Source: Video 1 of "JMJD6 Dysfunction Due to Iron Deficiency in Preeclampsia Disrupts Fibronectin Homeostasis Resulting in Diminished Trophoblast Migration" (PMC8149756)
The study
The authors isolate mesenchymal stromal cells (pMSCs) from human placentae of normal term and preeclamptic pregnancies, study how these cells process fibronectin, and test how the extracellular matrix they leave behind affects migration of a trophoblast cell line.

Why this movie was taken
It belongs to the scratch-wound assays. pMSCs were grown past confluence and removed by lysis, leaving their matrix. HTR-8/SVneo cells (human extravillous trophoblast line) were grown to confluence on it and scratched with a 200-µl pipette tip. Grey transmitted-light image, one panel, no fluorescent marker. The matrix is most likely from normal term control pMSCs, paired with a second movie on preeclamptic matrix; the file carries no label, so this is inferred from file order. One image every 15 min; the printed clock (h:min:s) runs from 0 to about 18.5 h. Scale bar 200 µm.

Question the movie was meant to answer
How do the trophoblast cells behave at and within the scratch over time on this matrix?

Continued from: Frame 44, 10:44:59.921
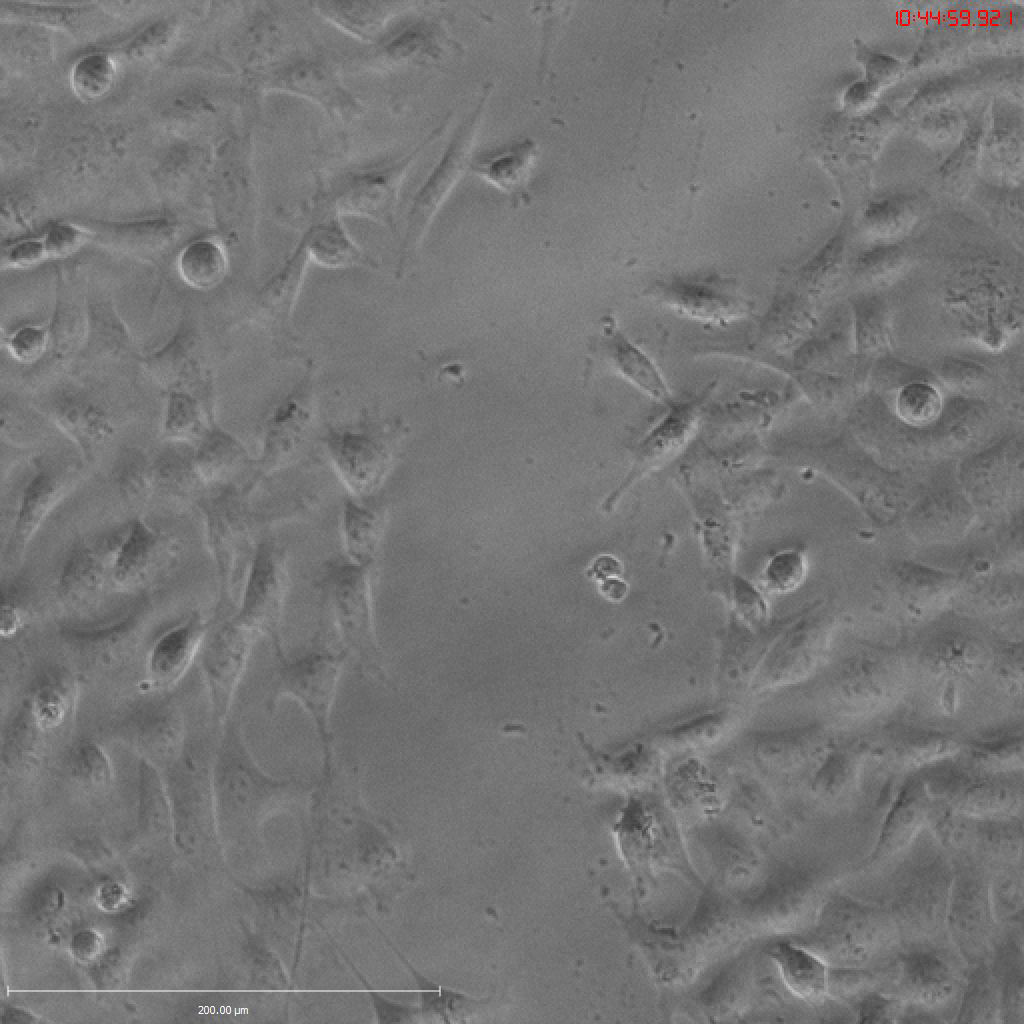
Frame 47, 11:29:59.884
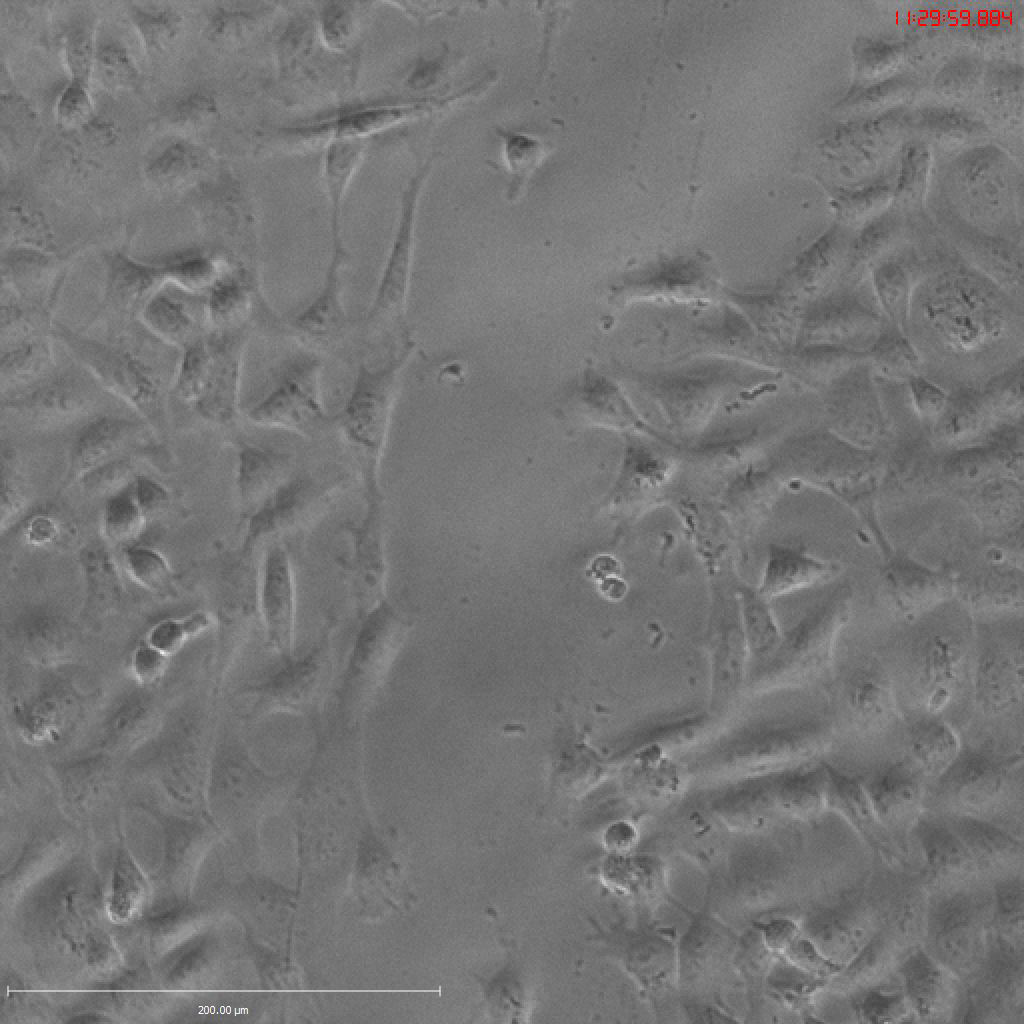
The trophoblasts keep narrowing the wound, and the loose margin now straightens into a nearly continuous line of elongated cells lying along it. One edge cell slides upward and stretches while a spindle cell slides down toward it, together filling an indentation by roughly 40 µm. Lengthwise sliding therefore helps repair this border, although it adds little at the foremost line. Tension between touching cells or aligned matrix could produce the smooth edge; neither is visible. The isolated upper leader makes no net gain.

On the denser margin, the two spindle cells broaden and spreading cells fill in behind them, so their separation was temporary. Fronts gain roughly 10-20 µm, leaving a gap of about 75-150 µm.

Division continues. Several round cells on both sides become pairs, and some daughters are already re-spreading. A debris-laden cell at the lower denser front rounds by 11:00 and apparently divides by 11:15, so carrying debris probably does not prevent mitosis.

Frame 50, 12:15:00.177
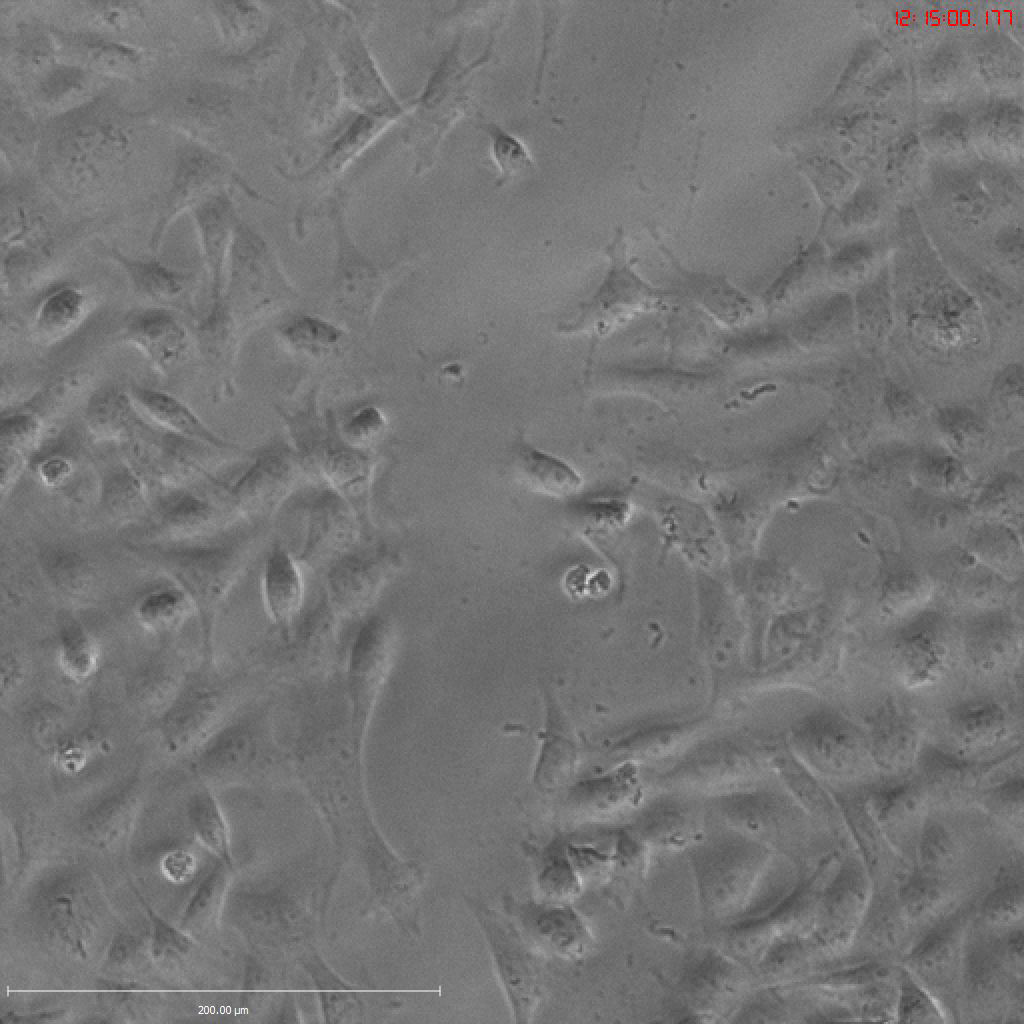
The trophoblasts keep closing from the denser margin, while the straight border on the loose side breaks up, so that alignment did not hold. Its elongated edge cells part between 11:45 and 12:00. One spindle near the break then shortens into a compact body by 12:15, by contraction or early mitotic rounding, and the border above it falls back about 25 µm. Weak cell-cell cohesion is a likely cause.

On the denser side, an upper spindle cell and a compact cell below it each advance roughly 20-25 µm. Lower down, the pair at the debris field re-spreads by 12:00 and carries that front about 25-30 µm forward, suggesting daughters quickly regain traction. The inert mid-wound pair shifts about 10 µm as the front reaches it, probably nudged or pulled by neighbours. The gap is now about 20-140 µm, narrowest near the lower end, where a spindle tip from the denser side nearly meets an opposing cell.

Most recent mitotic pairs have re-spread. A few small granular round bodies on the loose side drift without spreading and are probably loose or dying cells.

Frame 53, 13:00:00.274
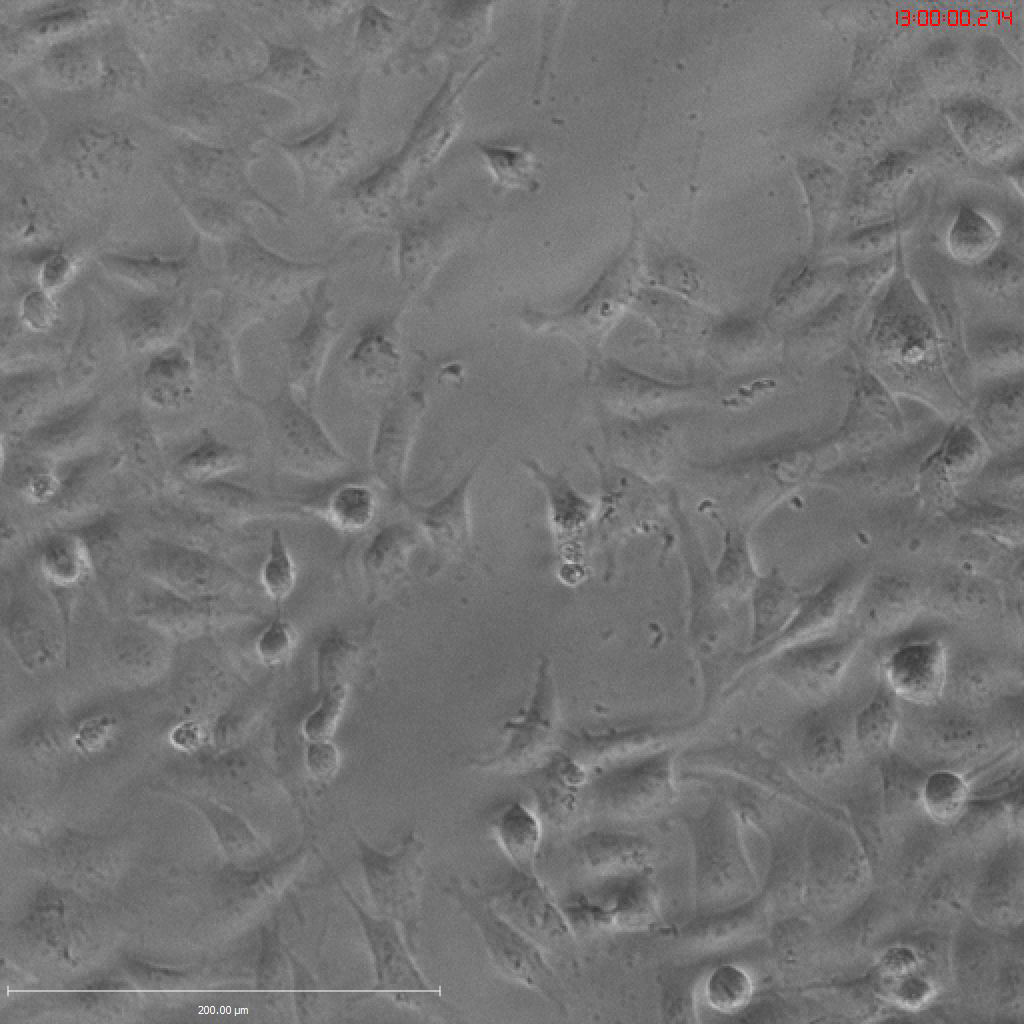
One trophoblast from the denser margin now crosses the wound, making the first contact with the opposite side. The upper spindle cell of 12:15 apparently covers some 45-50 µm by 13:00, loses its neighbours and joins a loose-side group that had put out a thin protrusion by 12:30; the compact cell just below it stays behind. This looks like individual rather than sheet migration, and leaves about 30 µm open. Lower down, a spindle cell extends a foot roughly 30 µm into the gap.

On the loose side, below the break in the border, the long edge spindle and a compact cell behind it both round up by 12:30 and divide by 12:45, and the local front drops back about 20 µm. Mitotic rounding probably explains this retreat, but not the break itself, which opened at least half an hour before. Both pairs lie along the wound, like their mothers; elsewhere, retained adhesions and retraction fibres guide spindle orientation [PMC7614879], so these divisions add cells without pushing forward. A third edge cell beside the break is round by 12:45-13:00 and still undivided.

The inert pair turns and shifts toward an adjoining denser-margin cell, probably pulled. Cells far behind both fronts also divide.

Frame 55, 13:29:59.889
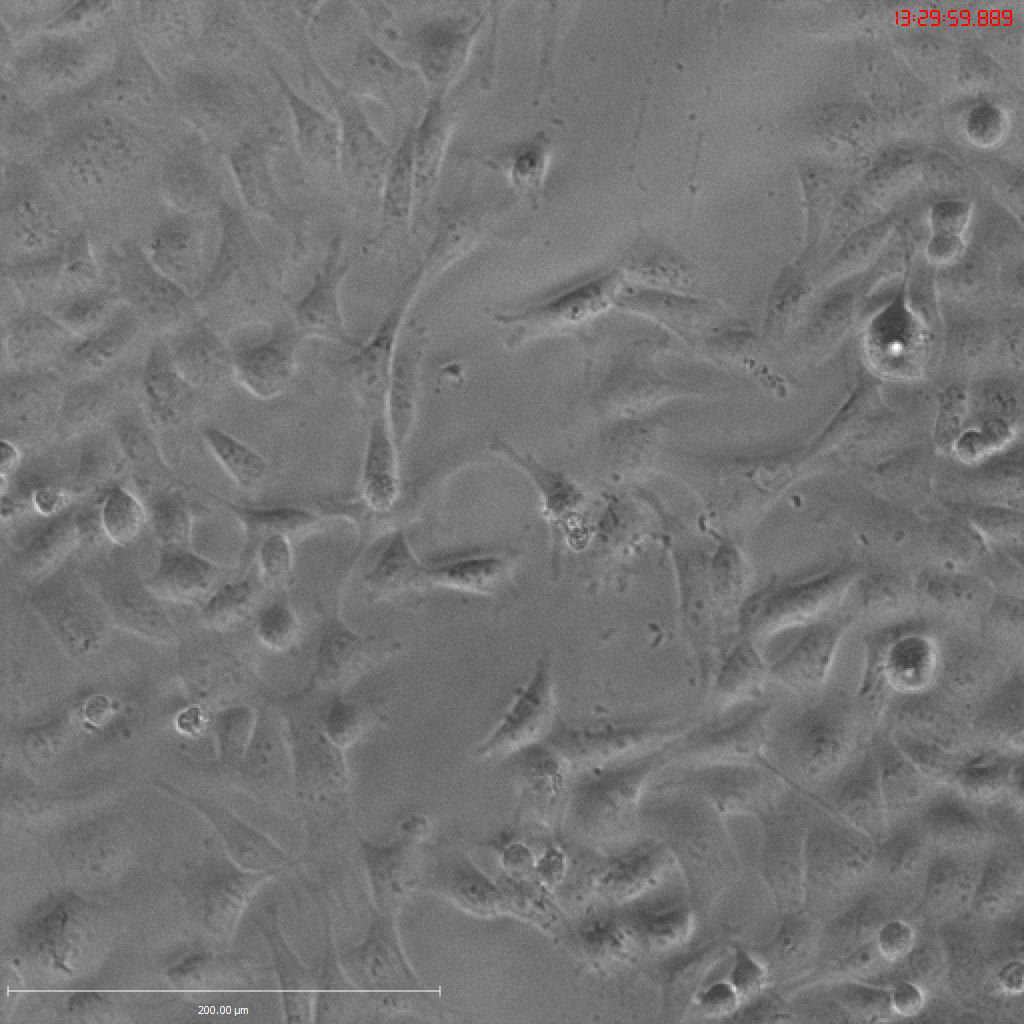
The trophoblasts bring the opposing fronts close at several points, but closure stays piecemeal. At mid-height, the cell that apparently crossed earlier stays linked to its new neighbours while swinging from upright to pointing back across the wound, leaving about 15-20 µm open. Low polarity persistence is one explanation; pull from those neighbours is another. Above it, a denser-side cell narrows into a spindle and extends its tip about 15 µm. Lower down, a denser-side cell swings across and seems to touch the loose side, exposing substrate behind it, so this bridge forms by repositioning, not added cover.

On the loose border, the daughters nearest the gap flatten by 13:30 and bulge inward, recovering lost ground. The lower spindle's foot makes no net gain.

Mitosis remains frequent. A teardrop cell at the lower denser front rounds fully by 13:15 and is a pair by 13:30, while several cells farther back, and one at the loose border, also divide. A large triangular cell behind the denser front contracts into a teardrop, possibly entering mitosis.

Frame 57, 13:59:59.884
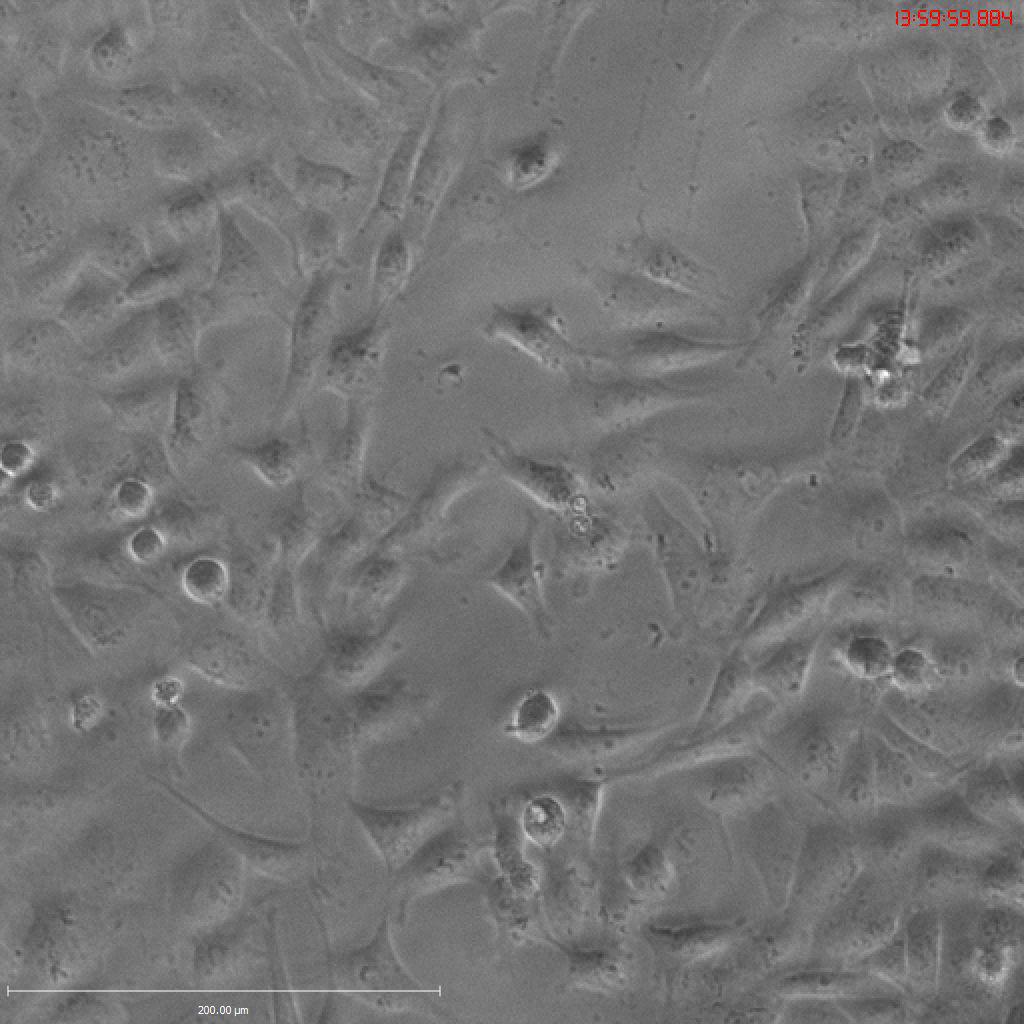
The trophoblasts gain little net ground at mid-height, because edge cells contract, reverse or enter mitosis, but the lower crossing holds. There the contact made at 13:30 thickens into a short band of touching cells, so this bridge, unlike the one above, is not just a passing touch. The cell that apparently crossed at 13:00 leaves its loose-side neighbours and moves back some 25 µm to stand alone near the denser front; weak cell-cell adhesion is a likely reason. Just above, a loose-side lamella nearly meets a denser-side tip, now the closest mid-height contact.

On the loose border, two edge bodies about 85-90 µm apart are joined by a taut thread at 13:45. By 14:00 it is gone, they have re-spread, and the border lies about 20 µm back. At 13:30 a long cell had stretched between these two points, down to where an edge cell divided at 13:15, so the thread is more likely a retraction fibre left as that cell pulled in than a bridge between sisters.

The lower denser-side spindle rounds up, probably for mitosis, withdrawing its foot. Behind both fronts, several round cells become pairs. The large teardrop cell rounds, then becomes many-lobed; abnormal multipolar division or apoptotic blebbing could explain this.

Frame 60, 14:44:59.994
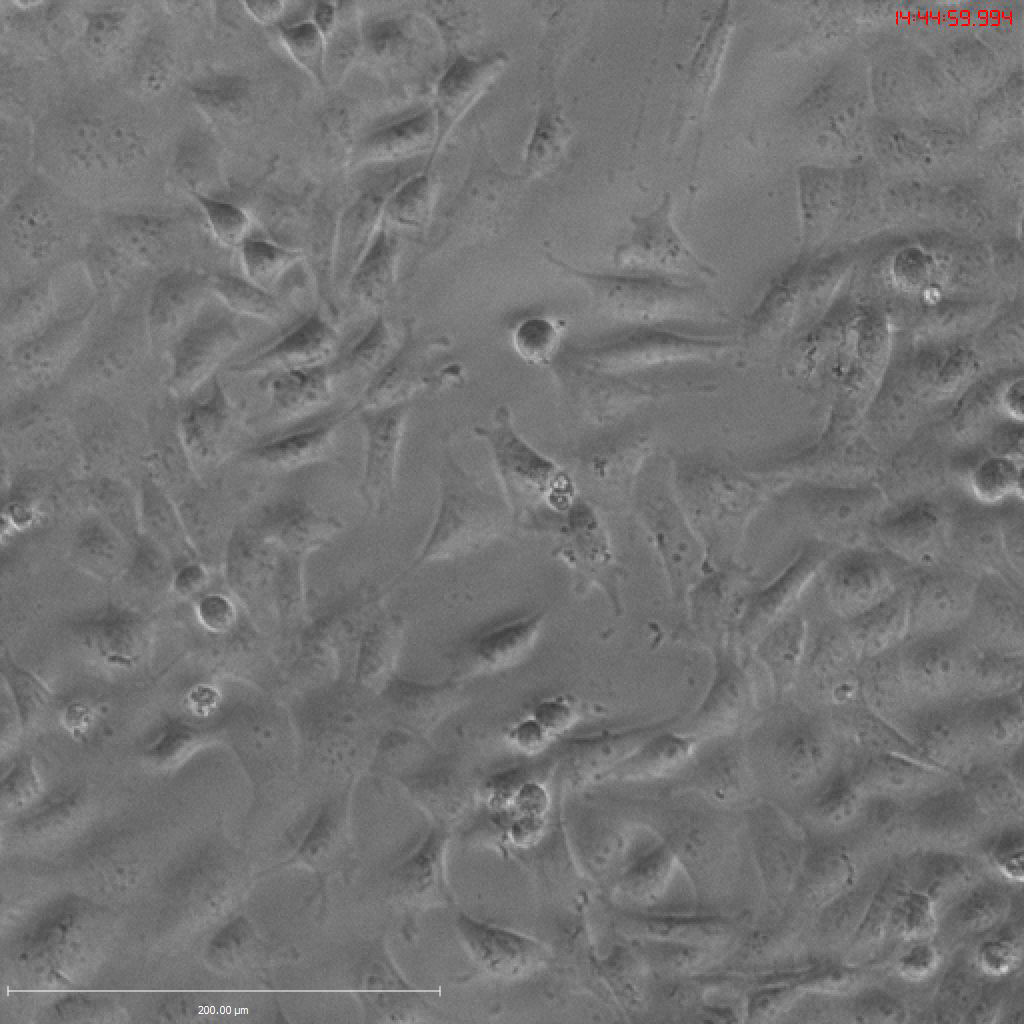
The trophoblasts resume closure from the loose margin, where edge cells turn from lying along the wound to slanting across it. By 14:15 several have pivoted, and by 14:45 one thin, footed protrusion reaches a stationary fragment some 25 µm ahead. The opposing leader meanwhile rounds by 14:30, probably entering mitosis and giving up its protrusion, yet the gap there still falls from about 45 to 30 µm. Space opened behind the edge may favour this turn, which is a guess.

Below, the loose-side lamella becomes a flat triangular cell that contacts the denser front, leaving a space behind it. The cell that crossed earlier stretches again and slides some 30 µm, one end nearing the loose border.

A triangular loose-side cell contracts, rounds by 14:30 and divides by 14:45. Both round cells at the lower denser front also divide. The many-lobed mass has largely resolved into a flat granular cell and a nearby round body, so irregular division now seems likelier than apoptosis.

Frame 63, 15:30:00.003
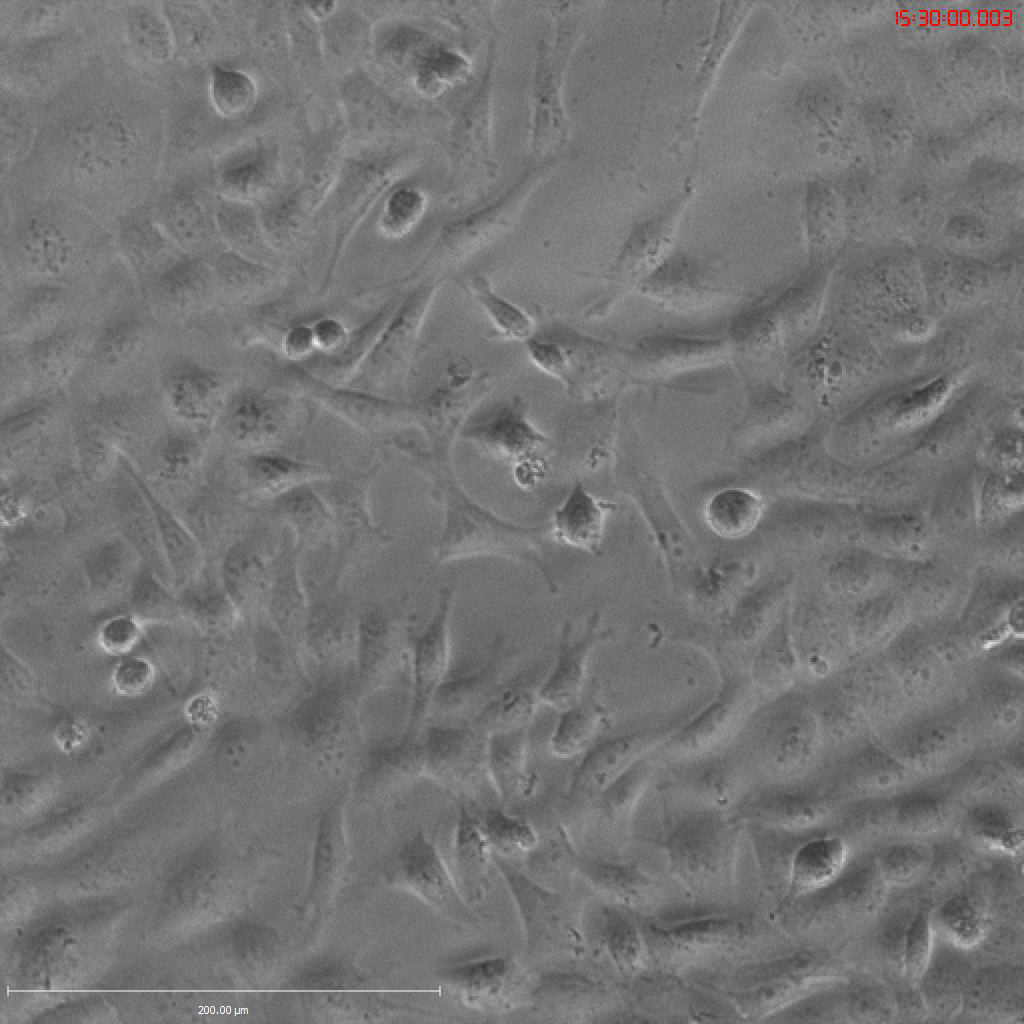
The trophoblasts now bridge the wound at mid-height with a loose chain of cells, leaving small unfilled pockets and a wider gap above. Mitosis in the denser-side leader only briefly delayed closure: the round cell is a pair by 15:00, and by 15:30 one elongated daughter points across the wound, its tip about 15 µm from the loose front. Unlike the divisions that lay along the border, this one adds a cell facing the gap.

On the loose side, edge cells cover the fragment reached earlier and join the concave-edged triangular cell, whose taut outline suggests contractile tension between adhesions. The cell that had crossed slides a further 35 µm, turns upright and rejoins the loose margin. The inert pair moves about 15 µm with one neighbour as another contracts away, supporting passive dragging.

Higher up, a long loose-side spindle reaches into the gap, but a denser-side cell withdraws its tip, leaving about 60 µm. Several loose-side cells round up together, and two become pairs by 15:30; the lower pairs have re-spread.

